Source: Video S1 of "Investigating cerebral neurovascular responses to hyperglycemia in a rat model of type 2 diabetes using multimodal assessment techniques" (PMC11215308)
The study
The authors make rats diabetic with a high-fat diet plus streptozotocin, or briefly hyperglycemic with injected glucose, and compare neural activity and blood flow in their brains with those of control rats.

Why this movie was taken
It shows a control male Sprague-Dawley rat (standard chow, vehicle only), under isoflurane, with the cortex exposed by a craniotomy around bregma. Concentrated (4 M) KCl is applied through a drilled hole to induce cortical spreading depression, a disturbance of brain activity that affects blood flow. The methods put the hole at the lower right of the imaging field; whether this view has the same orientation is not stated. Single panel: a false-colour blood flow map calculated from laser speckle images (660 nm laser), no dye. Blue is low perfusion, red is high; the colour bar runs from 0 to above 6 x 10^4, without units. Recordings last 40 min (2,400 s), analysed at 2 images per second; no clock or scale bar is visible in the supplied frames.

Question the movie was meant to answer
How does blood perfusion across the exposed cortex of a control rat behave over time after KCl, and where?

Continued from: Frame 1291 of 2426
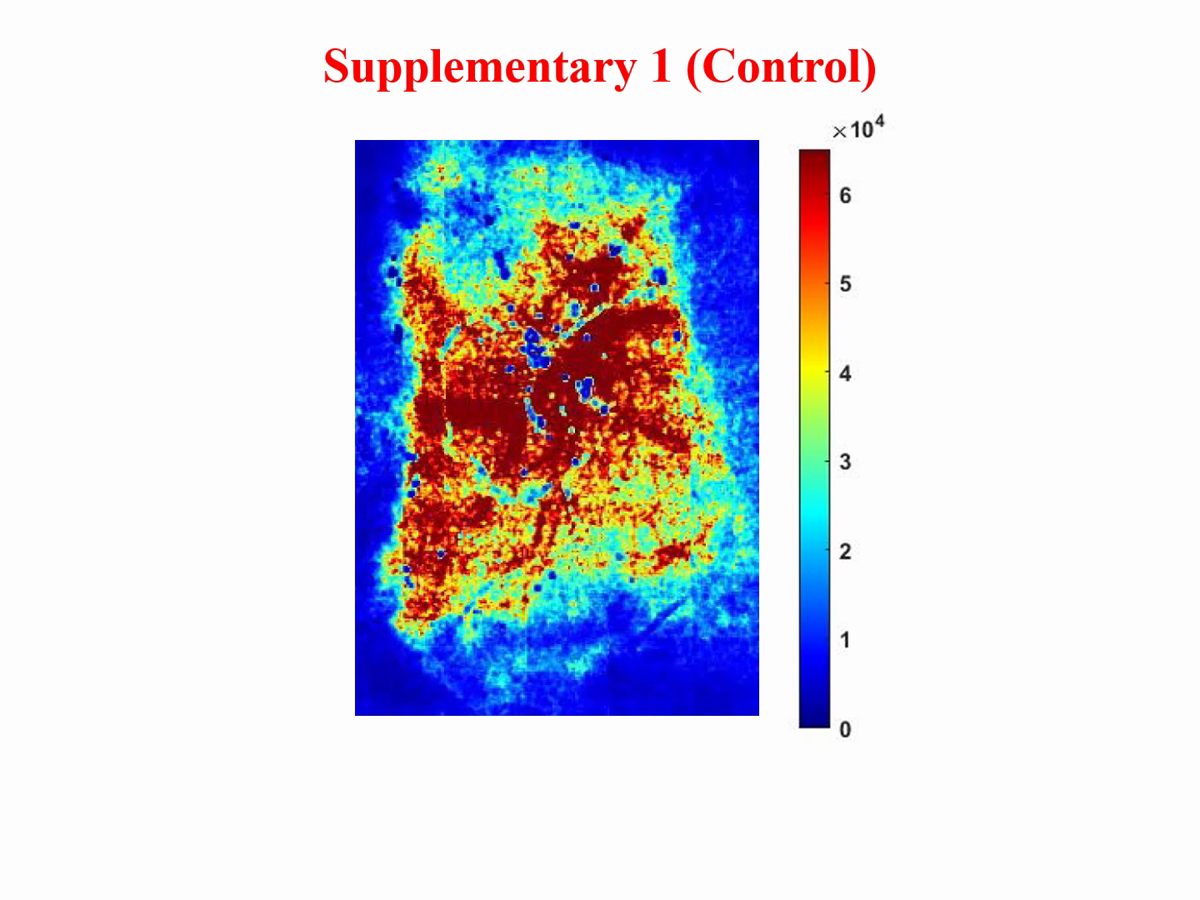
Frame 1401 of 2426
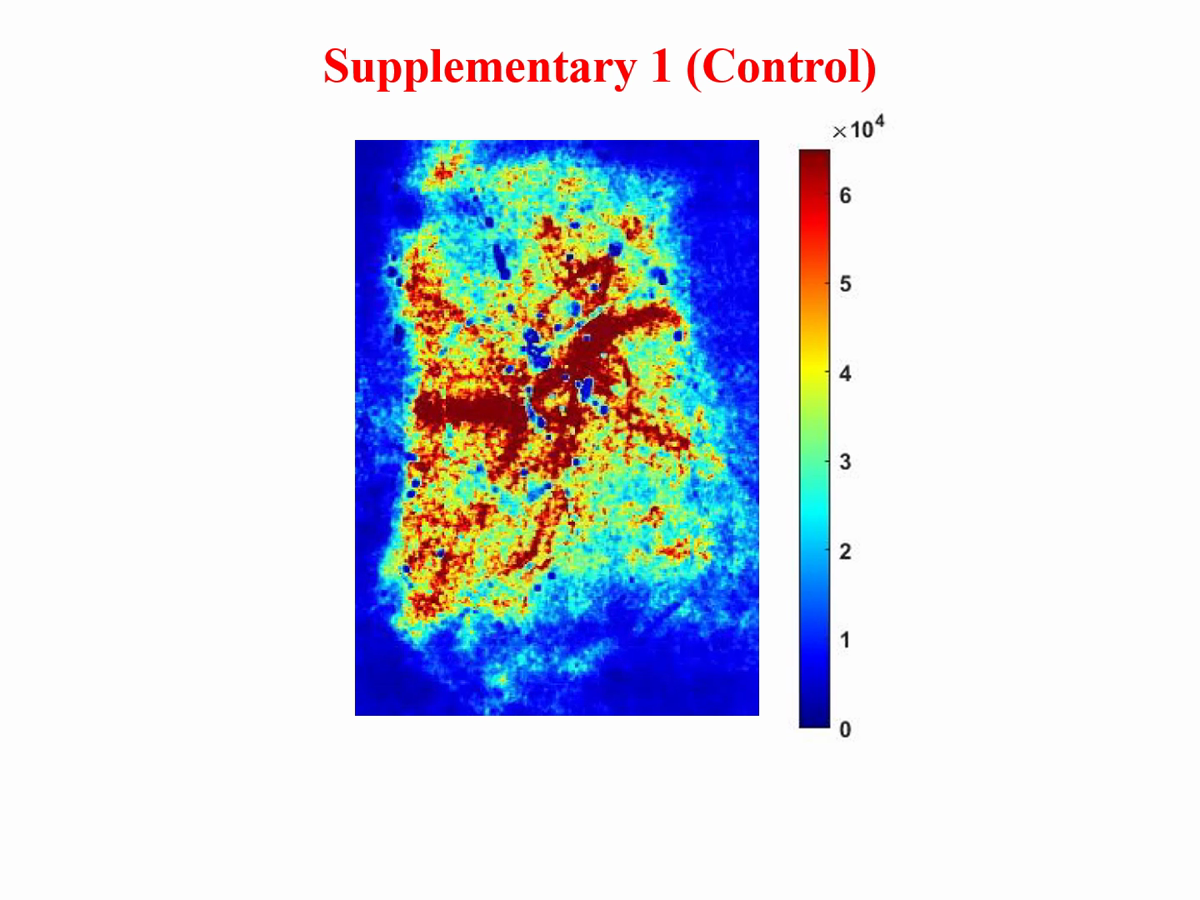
The fifth surge peaks beyond the main vessel and then subsides, with recovery again leading on the short vessel's side. For about 20–30 s, tissue around and beyond the main vessel saturates more widely, and the far end follows in patches to about 4–5 × 10⁴, much as in earlier surges. It gets there about 85 s after flow rose beside the short vessel, against roughly 40 s in the first surge and nearly a minute in the third. The response is thus spreading more slowly without weakening, probably because tissue is still partly refractory when waves follow each other within 4–5 min. The far-end patch also rises to nearly 3, its best reading since the first surge, so whatever obscures it has partly cleared.

The short vessel's side then falls to about 2.5–3 while tissue beyond the main vessel is still high. The decline spreads over the next 40 s or so and slows, as arterioles probably regain tone, leaving most tissue at about 3–5 and the opposite side patchily higher. One far-corner spot stays high as its surroundings fade.

The short vessel loses much of its fast-flow signal this time, so the sustained flow after the fourth surge is not a consistent feature. Prolonged low flow is still not evident.

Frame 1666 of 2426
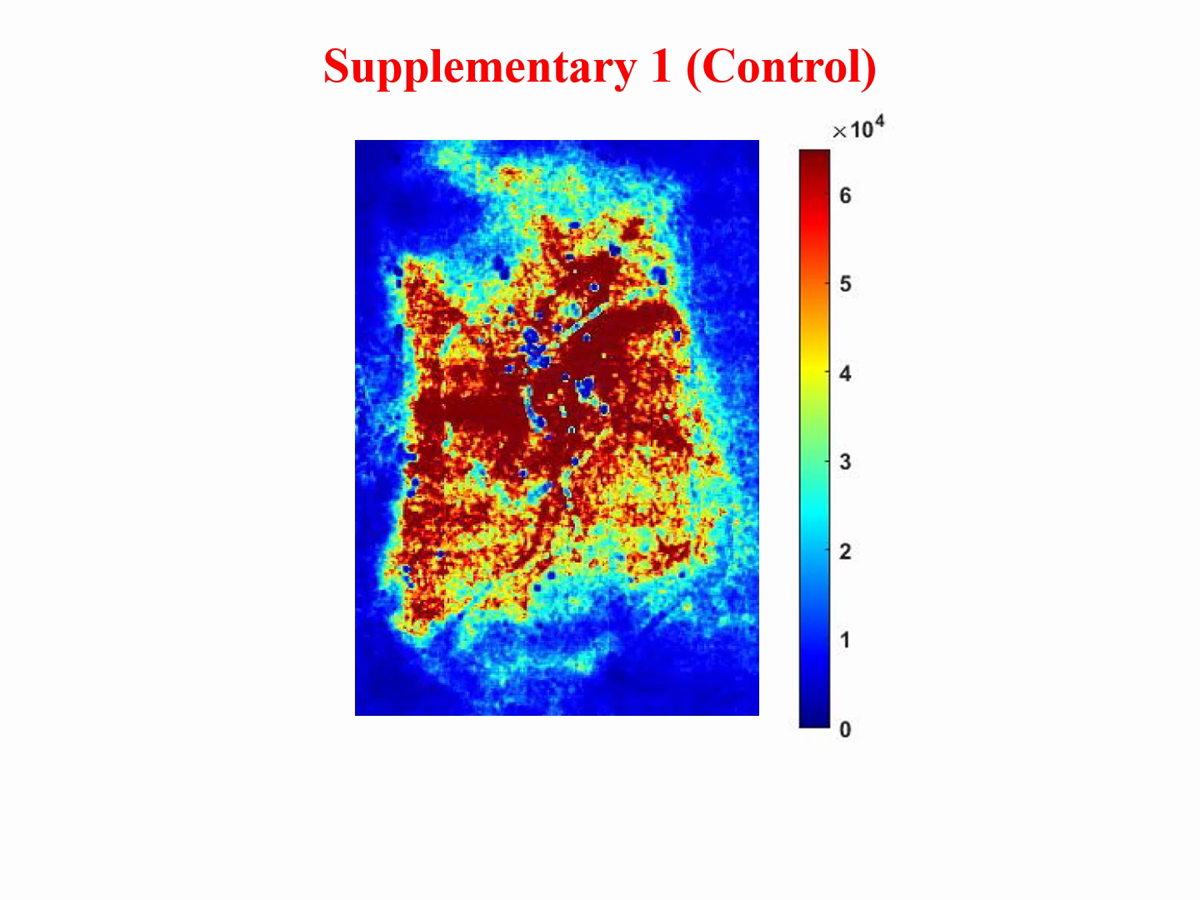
The cortex goes on recovering from the fifth surge, pauses for longer than in recent cycles, and then launches a sixth. For about 2–2.5 min, arterioles probably regain tone: flow eases beyond the main vessel, though it stays near 4 × 10⁴, well above its first-frame level, and the short vessel's side drifts to about 3. Prolonged low flow is still missing.

The lower cortex then dips by about a fifth, from the short vessel, which loses about a quarter, across to the middle, while cortex beyond the main vessel barely changes. This is the clearest of the local dips and again comes within about half a minute of the rise, as expected if constriction leads each wave.

Flow next rises in the lower cortex, below the main vessel and beside the short vessel nearly together. Within about 45 s it saturates on both sides of the main vessel and along the opposite side, while the short vessel's side reaches about 4 and the far end lags. This surge comes about 6.5 min after the fifth, so the rhythm of 4–4.5 min has slowed. Diffusing KCl may be triggering less readily, or repeated depolarisation may leave neurons slower to recover excitability.

The far-end low patch spreads to its corner, falls to about 1 or less between surges and stays there through the new rise. Fluid or another obstruction fits best; local ischaemia cannot be excluded.

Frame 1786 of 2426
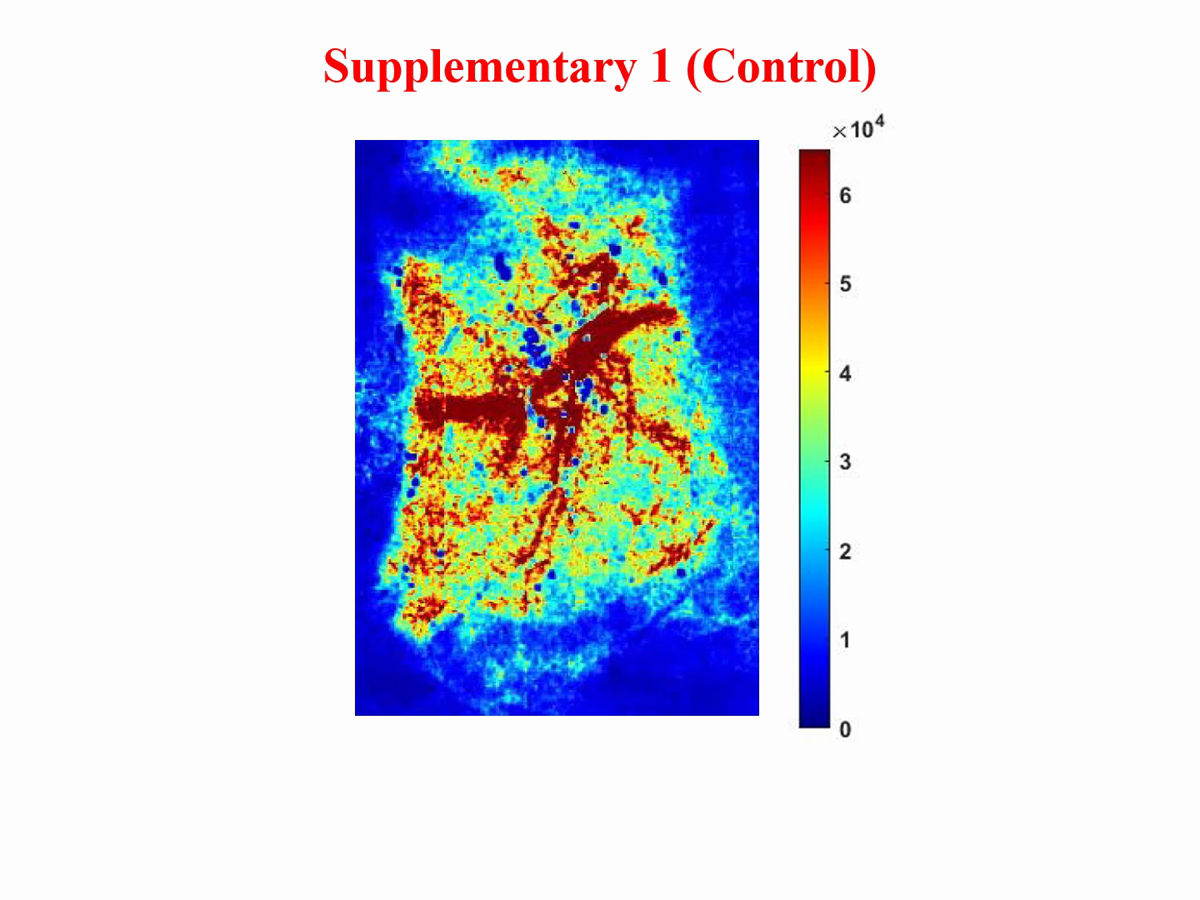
The sixth surge peaks beyond the main vessel and then subsides, again with recovery leading on the short vessel's side. Over the first 40 s or so, tissue beyond the main vessel saturates more widely and the far end climbs in patches to about 4–5 × 10⁴ or higher, about the same height as in the fifth surge. What differs is speed: the far end responds about 50 s after the start, against about 85 s last time. The longer rest before this wave may have let neurons recover excitability and conduct it faster, though this is one comparison. Only the outermost far rim reads higher than before, and because it borders the shifting low patch that could be optical.

The short vessel's side then falls to about 3 while tissue beyond the main vessel is still high. The decline is fastest over the next 40–60 s, as arterioles probably regain tone, leaving most tissue at 3–5 and the opposite side patchily higher. Prolonged low flow is still not evident.

A curved low-reading track beyond the main vessel sharpens near the peak, then fades during recovery, compatible with arterial constriction relaxing or with failed estimates. The far-end corner stays below 1 throughout, as expected of an obstruction or unperfused tissue.

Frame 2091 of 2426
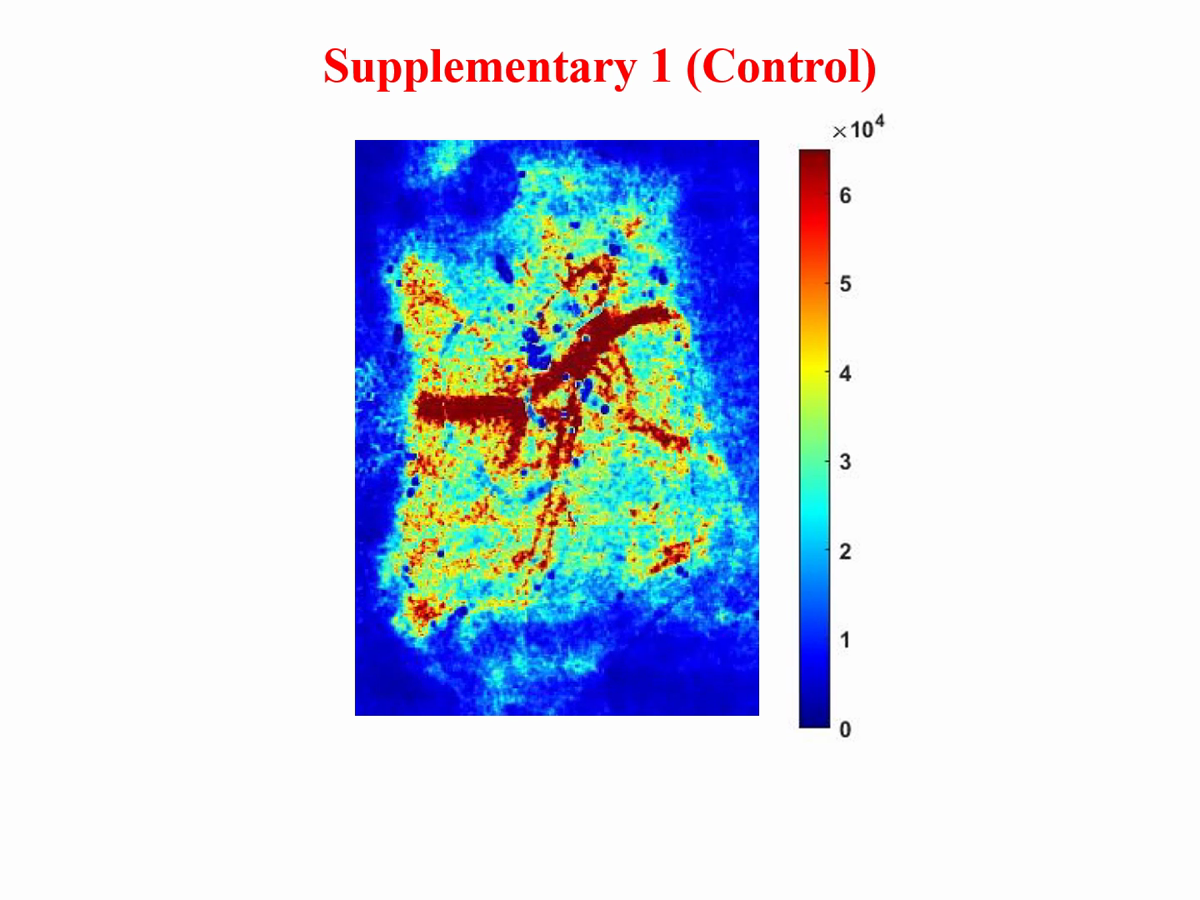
The cortex stays in recovery after the sixth surge, and no seventh follows over about 5 min. Nearly 8 min have now passed since that surge began, the longest quiet gap so far, and the local dip that preceded earlier surges does not appear either. The earlier slowing therefore continues: KCl at the source has probably diffused or been cleared below the level that triggers depolarisation, or neurons are harder to excite. Flow alone cannot separate these.

Tissue perfusion drifts down gradually on both sides of the main vessel, from about 3–5 to 2.5–4 × 10⁴, without the travelling edge of earlier recoveries. Arterioles are probably regaining their last tone together, though a slow pressure drift would look similar. The opposite side remains patchily higher and the short vessel keeps its fast-flow line. Typical tissue is still about a third above its first-frame level, so prolonged low flow has not appeared.

At the far end, the low patch advances late with a rounded, sharp border over tissue that had read 3–5. That favours spreading surface fluid over ischaemia.

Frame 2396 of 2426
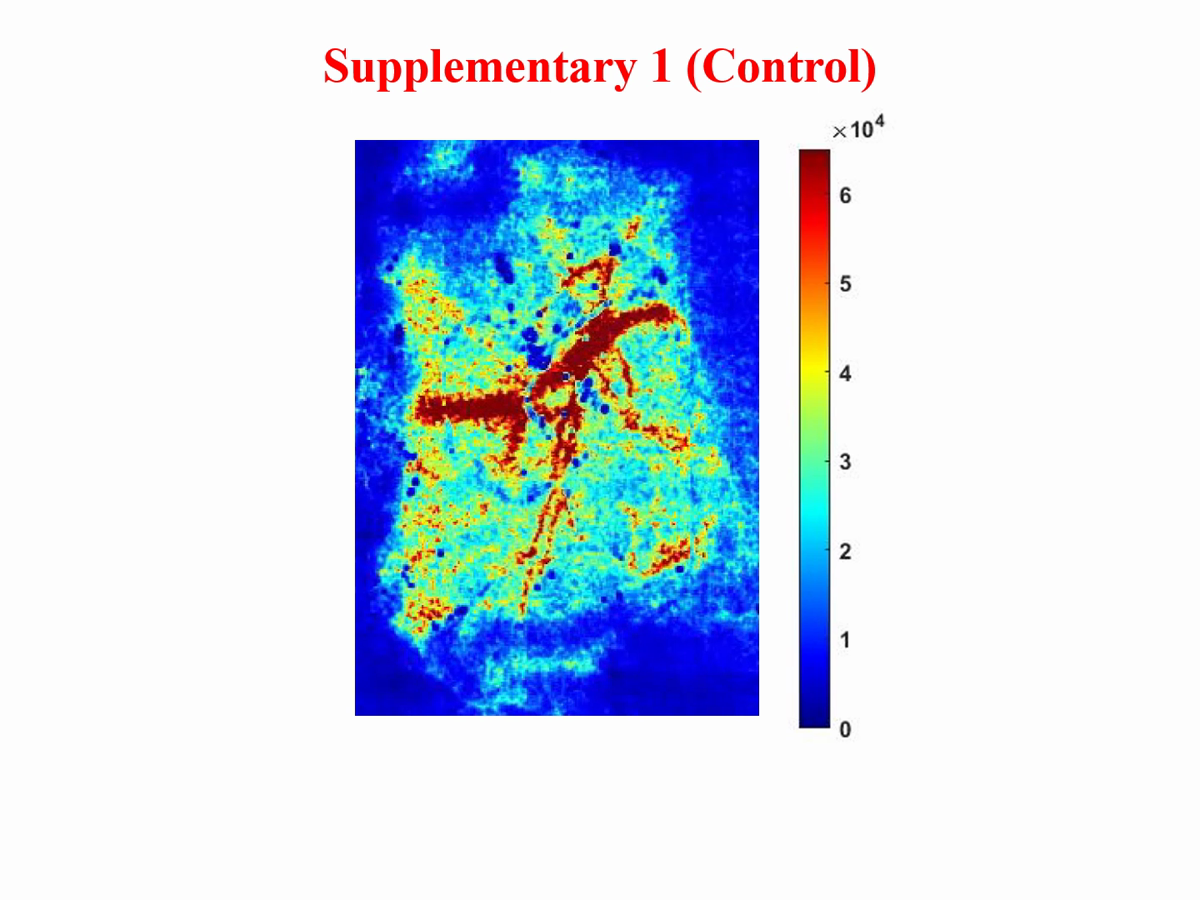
The cortex stays quiet for another 5 min, so nearly 13 min have now passed without a seventh surge, about twice the longest earlier interval. The KCl source has probably fallen below the level that triggers depolarisation, though less excitable neurons remain possible.

Tissue flow eases steadily, with small fluctuations, on both sides of the main vessel, to about 2.5–4 × 10⁴, and the main vessel's saturated band narrows gradually with it. Arterioles may be regaining their last tone, but a shared decline without a travelling edge equally suits falling blood pressure or an optical drift. The lower branch stands out more sharply as its surroundings fade.

The cortex still has not come all the way back: typical tissue reads about a fifth above the first frame, more around and beyond the main vessel and little or nothing at the far end. This control brain therefore shows six surges followed by slowly fading extra flow, and no clear prolonged low flow, assuming the first frame was a true baseline. At the far end, the low patch loses its rounded border as nearby tissue dims, again favouring shifting surface fluid, though reduced perfusion could contribute.

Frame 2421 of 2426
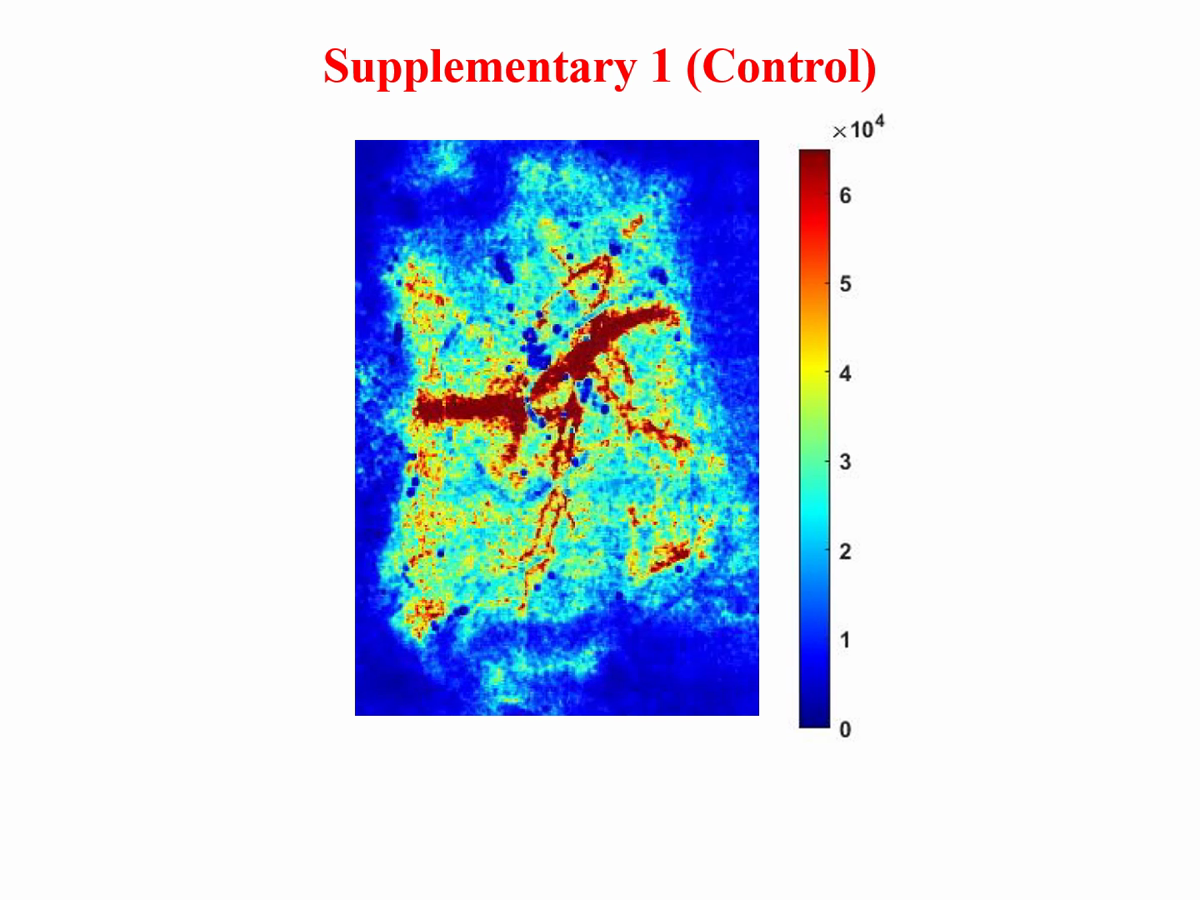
The cortex stays quiet for these last 25 s or so, with no seventh surge. Tissue holds at about 2.5–4 × 10⁴, and changes in the vessels and the patchily higher opposite side are no larger than the flicker between moments. The slow decline of the last few minutes has levelled or become too small to see over so short a time.

Over the whole recording, this control brain answers KCl with six separate flow surges. Each rises first in the lower cortex on the short vessel's side, crosses the main vessel and reaches the far end last; five of the six follow a brief local dip on the starting side, and in the first a dip ran ahead of the rise instead. After each surge flow fell only part of the way, and the floor between surges climbed until the fifth, then eased to about a fifth above its starting level. Arterioles evidently kept their ability to dilate but regained tone slowly. Recurrent depolarisation waves are the likeliest driver, but flow alone does not show them. Without a certain pre-KCl baseline, mild lasting low flow cannot be excluded.

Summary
In this anaesthetised rat, pial vessels supply cortex whose arterioles adjust flow to neural and glial activity. KCl probably triggers repeated spreading depolarisation, and the released K⁺ and other dilators relax arterioles until pumps restore ion gradients.

If the frames span 40 min evenly, six flow surges take hold beside the short vessel at about 1.5, 7.5, 11.5, 15.5, 20 and 27 min. If instead they play at 2 per second, all times halve. Each starts in the lower cortex on that side, crosses the main vessel and reaches the far end last, and recovery follows the same order. Tissue near the main vessel rises from about 2–3 × 10⁴ to above 5–6, at or beyond the top of the scale. Before surges 2–6 the lower cortex near the short vessel first dips by about 15–20% while the rest barely changes, probably brief arteriolar constriction leading the wave. Gaps run about 6, 4, 4, 4.5 and 6.5 min, and no surge follows in the last 13 min or so, perhaps because KCl dissipates or neurons become less excitable.

Flow does not fall fully back between surges. Beyond the main vessel the floor climbs from about 2.4 at the start to 3.0, 3.7, 3.9 and 4.3, then eases to about 3.1 at the end, so residual dilation outlasts each wave.

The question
The movie answers this well for flow, less so for cause. Perfusion rises six times, strongest around and beyond the main vessel, and mostly subsides: compare frame 1 with the high flow at 731, the fading surges at 191 and 1401, and the quiet cortex at 2421. All six surges spread from the short vessel's side, which fits a KCl source at the lower right.

Widespread prolonged low flow, common after a first wave in other rats (PMC6856663), was not evident; most tissue ends about a fifth above its first-frame level. A certain baseline, the marked KCl site and electrical recording are all missing, so depolarisation itself and mild lasting low flow cannot be established.

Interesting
1. A strip along the lower margin, near a dark round spot that could be the KCl hole, does not recover. It brightens in the first two surges, so it was perfused, but reads about 3–5 at frames 1 and 191 and near 2 or less at 731, 1401 and 2421. K⁺-induced constriction or local injury is possible, as is fluid or an optical change. Confidence is high in the signal loss, low in its cause. Vessel-diameter imaging, NaCl controls and histology would test it.

2. Crossing to the far end took about 40 s in the first surge, nearly a minute in the third, about 85 s in the fourth and fifth, then about 50 s in the sixth, after the longest rest, although the far end's peak changed little. Tissue may conduct slowly while relatively refractory. Confidence is moderate to low, from one animal. Varying the interval between KCl pulses while recording DC potential and flow would test it.

3. The dip before each later surge stays in the starting region, whereas in the first surge cortex ahead of the rise dipped by about 10–25%. Vessels may lose the constrictor phase with repetition except near the source; in mice the first wave is triphasic and later ones biphasic (PMC7393358). Confidence is high in the dips, low in the mechanism. Imaging arteriole diameter with K⁺ electrodes at both sites would test it.

